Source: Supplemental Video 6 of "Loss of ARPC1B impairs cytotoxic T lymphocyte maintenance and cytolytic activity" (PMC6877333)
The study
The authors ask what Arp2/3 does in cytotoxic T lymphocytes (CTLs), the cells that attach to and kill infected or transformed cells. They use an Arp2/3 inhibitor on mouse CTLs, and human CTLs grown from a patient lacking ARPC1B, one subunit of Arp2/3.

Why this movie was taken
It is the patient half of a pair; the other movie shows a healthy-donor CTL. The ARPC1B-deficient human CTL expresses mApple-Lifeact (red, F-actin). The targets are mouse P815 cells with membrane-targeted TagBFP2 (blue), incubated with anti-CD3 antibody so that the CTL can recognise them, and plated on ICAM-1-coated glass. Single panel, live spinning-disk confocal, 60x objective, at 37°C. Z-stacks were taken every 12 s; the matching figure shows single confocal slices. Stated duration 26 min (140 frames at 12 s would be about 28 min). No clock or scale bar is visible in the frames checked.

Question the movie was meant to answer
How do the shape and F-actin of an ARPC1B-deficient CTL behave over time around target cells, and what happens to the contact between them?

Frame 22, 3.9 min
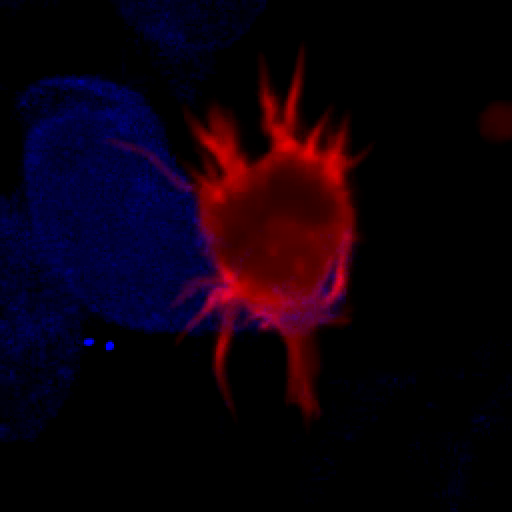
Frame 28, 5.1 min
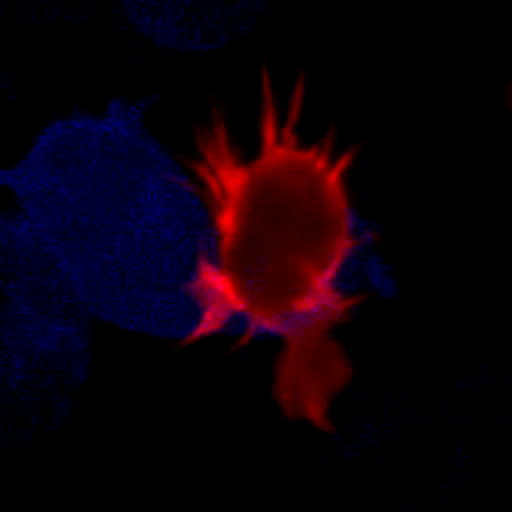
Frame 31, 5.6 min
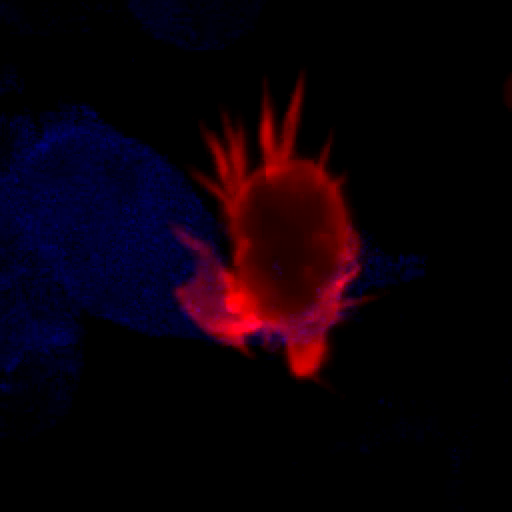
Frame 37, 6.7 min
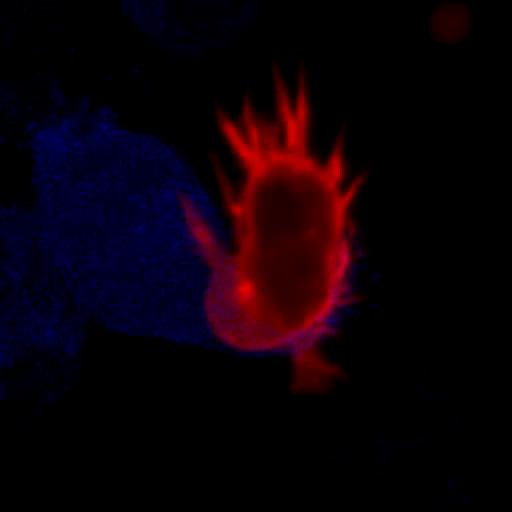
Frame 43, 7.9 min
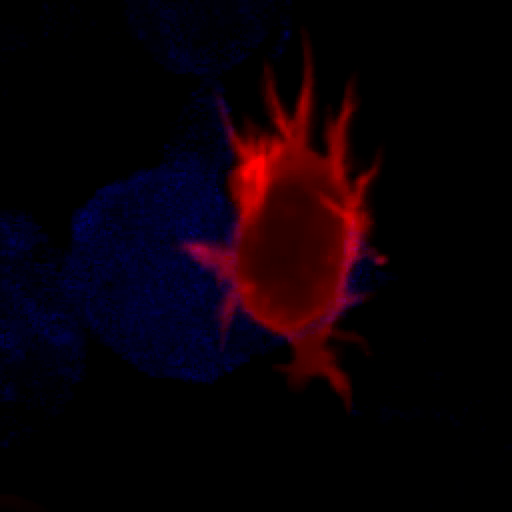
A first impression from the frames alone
F-actin-rich footholds alternate between the two ends of the contact. Seen: the upper finger collapses (3.9-5.1 min) as a webbed patch builds at the lower edge and fans into a sheet (5.1-6.7 min). That sheet shrinks by 7.3-7.9 min as a bright patch forms at the shoulder. The shoulder patch then frays (8.8-9.4 min) as a new lower sheet spreads. Three hand-overs in one direction then the other look more like a see-saw than independent failures. Inference: the two sites may compete for a limited pool of actin, activator or residual (possibly ARPC1A-containing) Arp2/3, so only one sheet can be sustained at a time. Target shape change that alternately presses on each end is an alternative.

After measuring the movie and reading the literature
Actin feet shift, but not a proven see-saw
In one immune cell lacking an actin-branching subunit, actin-rich sheets and patches came and went around its contact with a target cell, but only two of three supposed hand-overs between the two ends went in opposite directions and the pattern is not clearly beyond chance.

The claims that need tests fared as follows. Alternation: 2 of 3 hand-overs in one cell. Specificity: one donor cell, mixed. Competition for a limited pool, and z-summed intensity: cannot be tested from this movie.

A killer T cell normally spreads a branched-actin sheet over its target. In this ARPC1B-deficient cell the first reader saw sheets handed between the two ends of the contact and proposed competition.

The shapes are seen. The upper finger goes by frame 28 while a lower web fans into a sheet; the sheet narrows to a spike; a shoulder patch appears around 42-46; a second lower sheet follows at 48-52.

The see-saw is weaker. At frame 40 both ends are at or near their minimum and then rise together. A mid-contact knob persists between the two lower sheets, and the 'upper site' changes from a finger on the target to a patch beside free filopodia. Correlation is -0.53 (p=0.018) with one outline, -0.38 to -0.66 (p=0.03-0.11) with others, -0.27 by peak, and -0.24 to -0.44 (p=0.11-0.28) with the measure matched to the donor. Opposite signs occur in 17 of 31 frames. Against my reading, the sign is always negative in this window, 35 of 60 overlapping patient windows fall below -0.3, and the donor does so in only 1 of 8 windows. With about six independent samples, a weak alternation could be missed.

Contact actin trades off with protrusions elsewhere at about r=-0.9 in the window, but the donor does this in 7 of 8 windows and the patient's effect fades later. That speaks for a general, possibly geometric, relation and not for an ARPC1B effect. The target's bleb near the shoulder does not track the patch. Tilt through a single plane is not excluded.

The paper reports filopodia, an unstable synapse, early detachment and Arp2/3-formin competition. Figure 5C's stills miss the episode, and Supplemental Figure 2A scores fixed cells. I found no alternating ends described. Competing or alternating protrusions are known in neutrophils and microglia.

Conclusion: real, transient remodelling in one unstable contact. Alternation is partly present; its cause is untested, and competition between ends is unsupported. The next test is z-summed intensity at both ends in many patient and donor cells.

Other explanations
1. The two ends compete for actin, activator or residual ARPC1A-Arp2/3 (first reader). For: negative correlations; ARPC1A is raised on the blot in Figure 4A. Against: joint minimum at fr40, few independent samples, p=0.11-0.28 with the target-axis measure. Untested: the pool itself. About 10%.

2. Whole-cell trade-off between the contact and other protrusions. For: r about -0.9 in the window. Against as an ARPC1B effect: the donor shows it in 7 of 8 windows; in the patient it fades (frames 53-83: r=-0.18 to +0.53 by outline; whole 1-90: r=-0.16 to -0.44). Part may be geometric, as a moving cell shifts area between 'near' and 'far' zones. About 10% as main driver.

3. Focal plane, tilt or rolling. For: the matching stills are single slices, and the red centroid moves between y=211 and 265. Against: sharpness and body brightness do not follow it. Cannot be settled without the z-stacks. About 10%.

4. Target pressing on each end. The target does throw out a moving bleb by the shoulder in frames 41-49. Against: it does not track shoulder Lifeact (r=-0.04) or peak (r=0.09), and is nearly absent there (0.03-0.05) at fr44-45 when the patch is bright. For: lower-sector actin is weakly negative with it (r=-0.39, p=0.033). About 5%.

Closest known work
Nearest for this cell: PMC6877333 (source; opened, passages): filopodia, unstable synapse, Arp2/3-formin monomer competition; what it leaves out is the time course of sheets along the contact.
Nearest for the idea: PMC4900667 (opened, passages): neutrophil protrusions inhibit one another at long range through membrane tension, PLD2 and mTORC2; no target cell, no ARPC1B loss.
PMC10150694 (opened, passages): neutrophils with two competing fronts; one wins and one retracts, rather than alternating.
PMC6705860 (opened, passages): alternating active zones of peripheral ruffles in zig-zagging microglia, and cites lateral membrane waves as common in motile cells.
PMC7049817 (opened, passages): T-cell synapses break symmetry with WASP loss or CK666; no two-ended alternation in the passages read.
PMC8202084 (opened, passages): ARPC1B-deficient neutrophils migrate poorly; nothing on competing edges found.
PMC7882613 and PMC10553818: abstracts only (Arp3 loss raises formins and filopodia; sites compete by global feedback).
Left as new: only a description of one episode of shifting contact sheets in one ARPC1B-deficient CTL.

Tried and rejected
First target segmentation failed while the target was partly out of frame. The first automatic body outline swallowed the lower sheet; replaced by hand-fitted ellipses, then checked with a median core and fixed centre. Donor core tracker jumped; redone with whole-mask centroid and target axis. The leftmost-point tip tracker jumped between structures, so persistence of the mid-contact spike rests on viewing frames. Target bleb as driver of the shoulder patch: no correlation. My earlier reading that the contact/off-contact trade-off might be special to ARPC1B loss was dropped after the matched donor measurement. Patient target direction in that measure was fixed by hand at 190 deg. A lag scan gave a broad negative trough (lags -1 to +6) and a positive value at -6; too short a record to read as a rhythm.

